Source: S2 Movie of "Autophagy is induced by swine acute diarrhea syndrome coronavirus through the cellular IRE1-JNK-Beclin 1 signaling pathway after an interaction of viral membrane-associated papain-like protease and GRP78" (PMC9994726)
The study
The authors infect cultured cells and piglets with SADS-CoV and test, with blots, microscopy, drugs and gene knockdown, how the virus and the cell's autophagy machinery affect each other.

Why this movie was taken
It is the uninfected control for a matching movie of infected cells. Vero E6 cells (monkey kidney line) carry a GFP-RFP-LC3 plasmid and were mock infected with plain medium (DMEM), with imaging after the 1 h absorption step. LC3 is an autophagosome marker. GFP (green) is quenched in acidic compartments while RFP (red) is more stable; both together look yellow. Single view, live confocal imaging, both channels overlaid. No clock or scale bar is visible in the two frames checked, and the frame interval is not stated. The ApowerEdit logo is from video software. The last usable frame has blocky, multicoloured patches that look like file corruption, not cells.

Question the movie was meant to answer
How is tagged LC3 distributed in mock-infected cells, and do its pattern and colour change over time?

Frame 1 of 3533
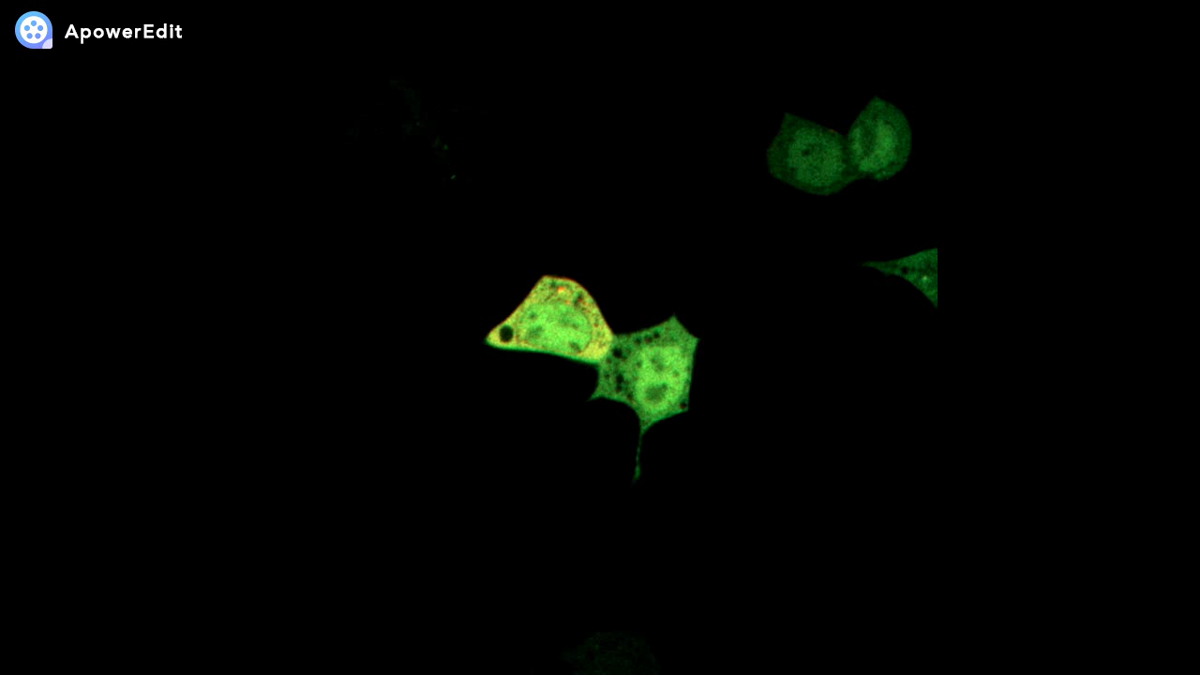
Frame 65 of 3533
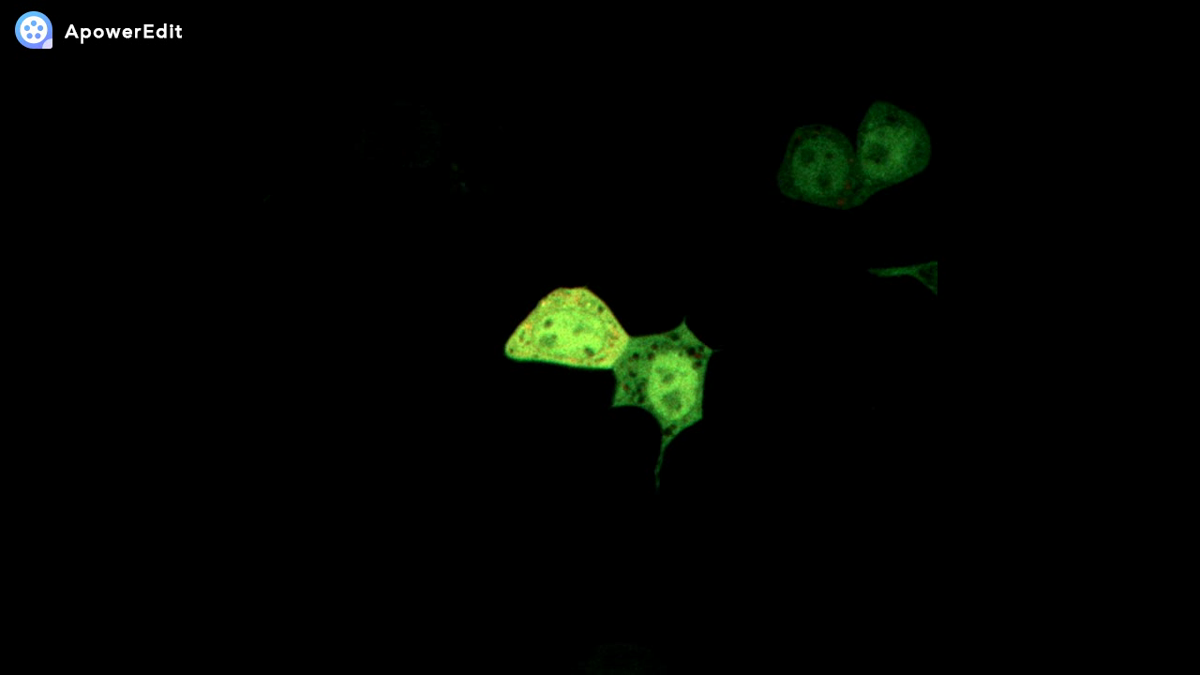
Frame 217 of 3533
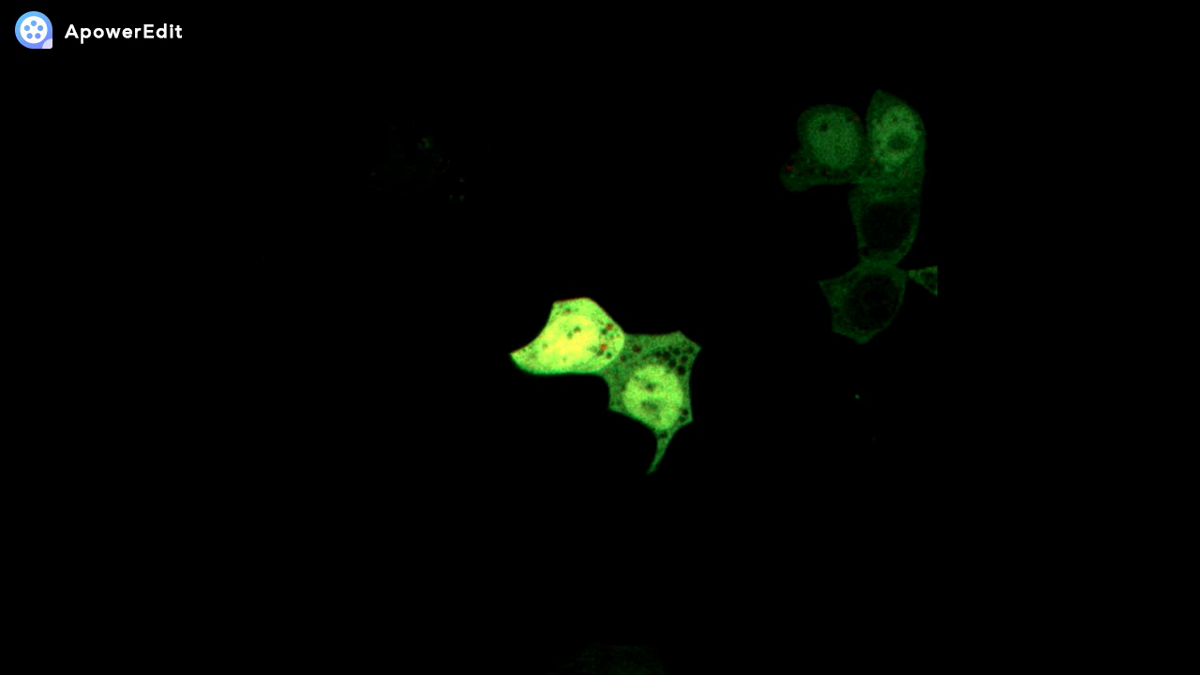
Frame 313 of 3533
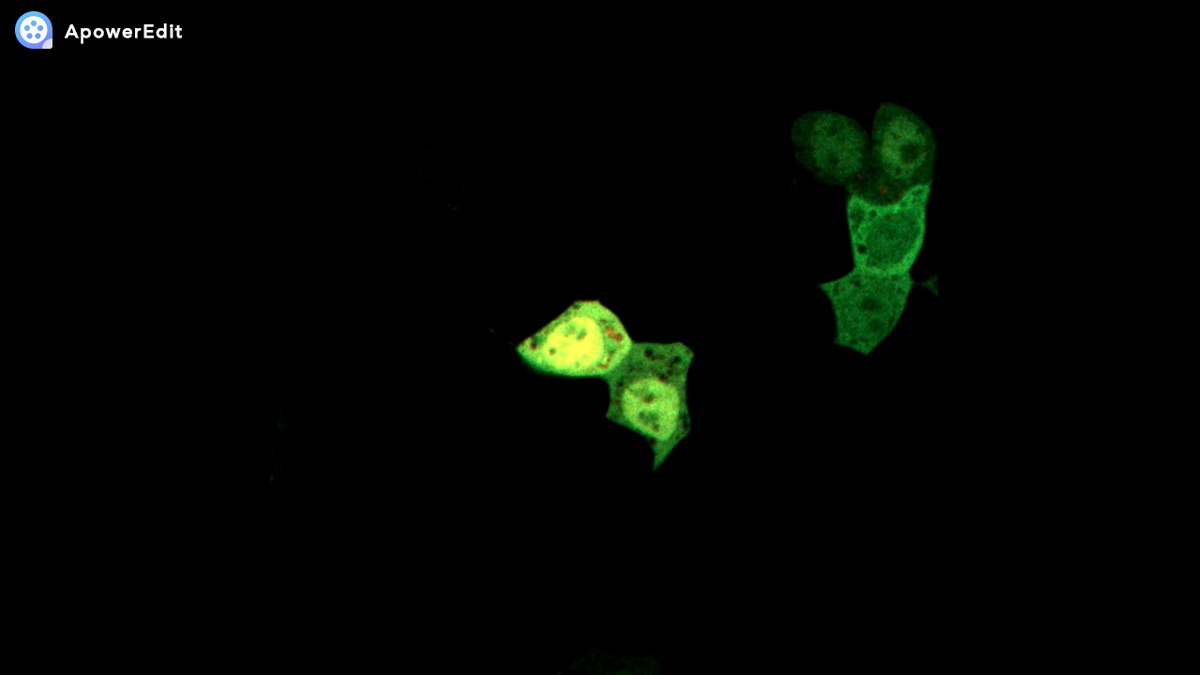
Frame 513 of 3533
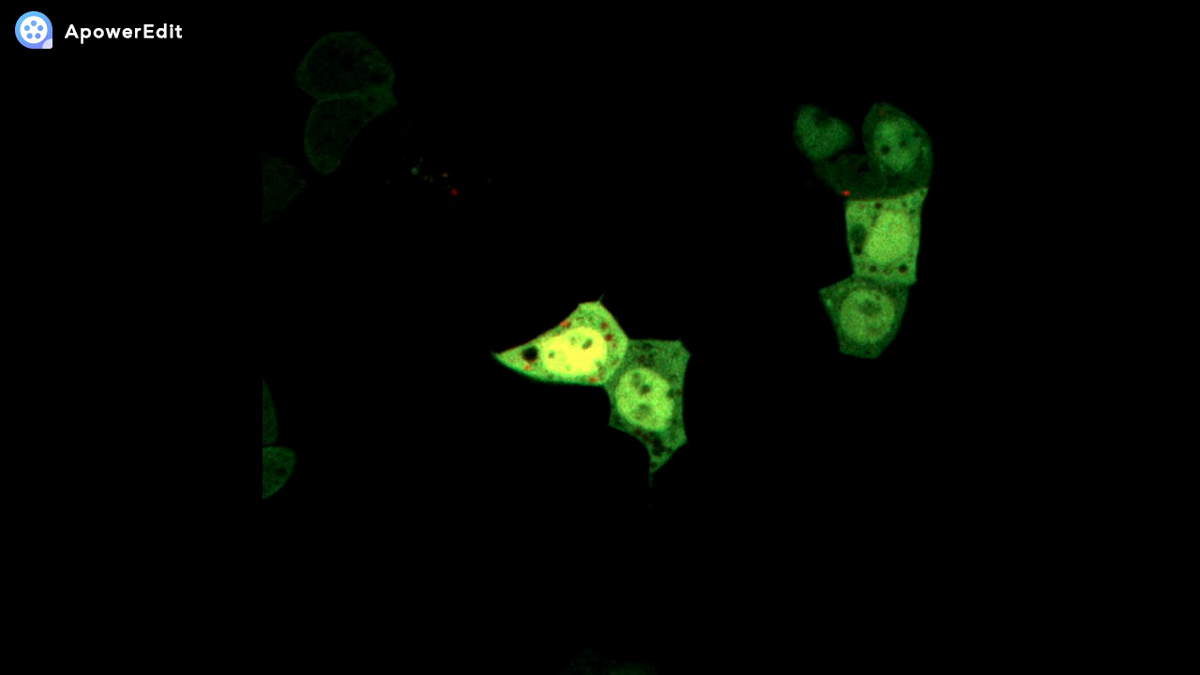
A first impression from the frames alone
RFP-rich compartments grow strongly in a cell with no visible soluble LC3 pool. The frames show dim specks from the start that change from mixed or GFP-leaning (about frame 513) to almost pure RFP, and keep brightening to frame 1403 without visible cytoplasm or nucleus. In every other cell the diffuse pool dominates. A reporter made in the cell should pass through the cytoplasm, so one reading is a very weak expresser whose reporter is cleared into lysosomes as fast as it is made, with stable RFP integrating over time. A second reading is uptake of reporter-bearing debris or vesicles from neighbours, which would make LC3-tagged RFP a label for heterophagy rather than autophagy. Photoproduced or lipofuscin-like autofluorescence is a third, less likely given the GFP at early times.

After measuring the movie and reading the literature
Red specks belong to very dim cells
At one spot in the uninfected movie, red specks that seemed to have no cell most likely lie in two very faint reporter-bearing cells, which the published figure shows but the compressed movie nearly hides, and their brightening fits the known build-up of stable red protein in lysosomes, although that cause was not tested.

What cannot be settled comes first. Nothing here tests acidity, lysosomal identity or transfer between cells, and there is one mock movie with one such speck group. The cause is therefore inferred.

What is seen is clear. In this group (1 of 1) the specks start dim and green-leaning and turn red. Their red signal rises about 100-fold while green stays low, and the red share goes from 0.25 to 0.95. The change begins around frames 360-450. Detected speck number levels off after frame 721 while red goes on rising, as if material gathers in a limited set of compartments.

The 'missing' cell is mostly a display effect. Averaging reveals a diffuse green body of about two grey levels in frames 1-361. The movie shows this for one of two inferred cells; the second is only outlined by specks. Source Fig 4E, mock, shows two dim green cells at the matching position at 1 h and 6 h, and red specks there from 12 h. Most other dim tiles in the field, 81 of 90 in all, lack such haze. In the infected movie one cell shows its specks first and its faint body later, and one red-only cluster shows no body; that movie is not a matched replicate.

The best reading, about 0.72, is two weak expressers in which stable RFP accumulates by basal autophagy while GFP is lost. Basal accumulation of protease-resistant RFP is stated in PMC9385206, so the mechanism is not new.

Two measurements limit this. First, red signal moves towards the neighbouring green pair: 5% lies within 50 pixels at frames 481-641 but 61-85% after 1121. Uptake of neighbours' material would also give that. It does not suit the early growth, most of which is far from the pair, so I put uptake as main source at about 0.12. Second, the diffuse haze falls by about two thirds, but other cells dim too, by roughly 8-18%, over the same period with unchanged sharpness. With black-level clipping, this makes a true loss of soluble reporter uncertain. Red specks also rise in the right-hand cells, about 9-fold, though they remain at most 2% of red there.

The paper calls mock puncta baseline flux and quantifies none of them. The modest lesson, for this site, is that faint cells in a clipped overlay can look like free red specks, and that their red light may reflect time as well as flux.

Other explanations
1. Uptake of reporter-bearing debris from neighbours as main source: about 0.12. For: late red is near the green pair (61-85% within 50 px after 1121); a large green object sits there at 631-721. Against: own diffuse reporter from the first frame; early growth mostly far from the pair, 95% beyond 50 px. Untested; may contribute.
2. Truly no soluble LC3, cleared as fast as made: about 0.05. For: nothing diffuse measured after frame 361. Against: early body and Fig 4E bodies; clipping hides a few grey levels.
3. Autofluorescence or photoproduct: about 0.05. For: early specks weak and greenish; no untransfected control. Against: 0.2-0.9 bodyless red specks per frame in the whole rest of the field against about 8-10 at the site.
4. Slow RFP maturation alone: about 0.04. For: right cells start green (R/G 0.11 to 0.35). Against: they do not become red-only.
5. Display, focus or codec effect: likely explains the missing body; as cause of the reddening about 0.02, since sharpness of other cells was flat over frames 1-481 and their red did not rise 100-fold. Focus at later frames was not measured.

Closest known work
Nearest, PMC9385206 (opened): RFP resists lysosomal proteolysis and accumulates in lysosomes under basal conditions, while GFP is degraded; a pre-existing free mRFP band is put down to basal autophagy. Same: proposed mechanism. Differs: blots of HeLa populations, not two dim Vero cells in time.
PMC4207750 (opened): cites that GFP-LC3 but not mRFP-LC3 loses fluorescence in acidic degradative conditions (pKa 5.9 vs 4.5); red-only puncta mark autolysosomes.
PMC3931630, PMC10085801 (openings only): red tags can be cleaved and/or accumulate in lysosomes.
PMC12039400, PMC12955746 (openings only): LC3 released or in extracellular vesicles; leads for the transfer rival.
Left as new: only the single-site time course; no new mechanism.

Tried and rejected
Boxes in a check (wrong montage scale) were discarded and redone in a check. My first-draft claim that specks are not concentrated at the contact side was tested and is true only early: the red signal later gathers near the green pair, so the uptake rival was raised from 0.07 to 0.12. Single-speck conversion could not be followed because specks move or leave focus between kept frames. No upper bound for the hidden late pool was set. Searches (titles and abstracts) found no paper on red-only cells with a lost soluble pool.

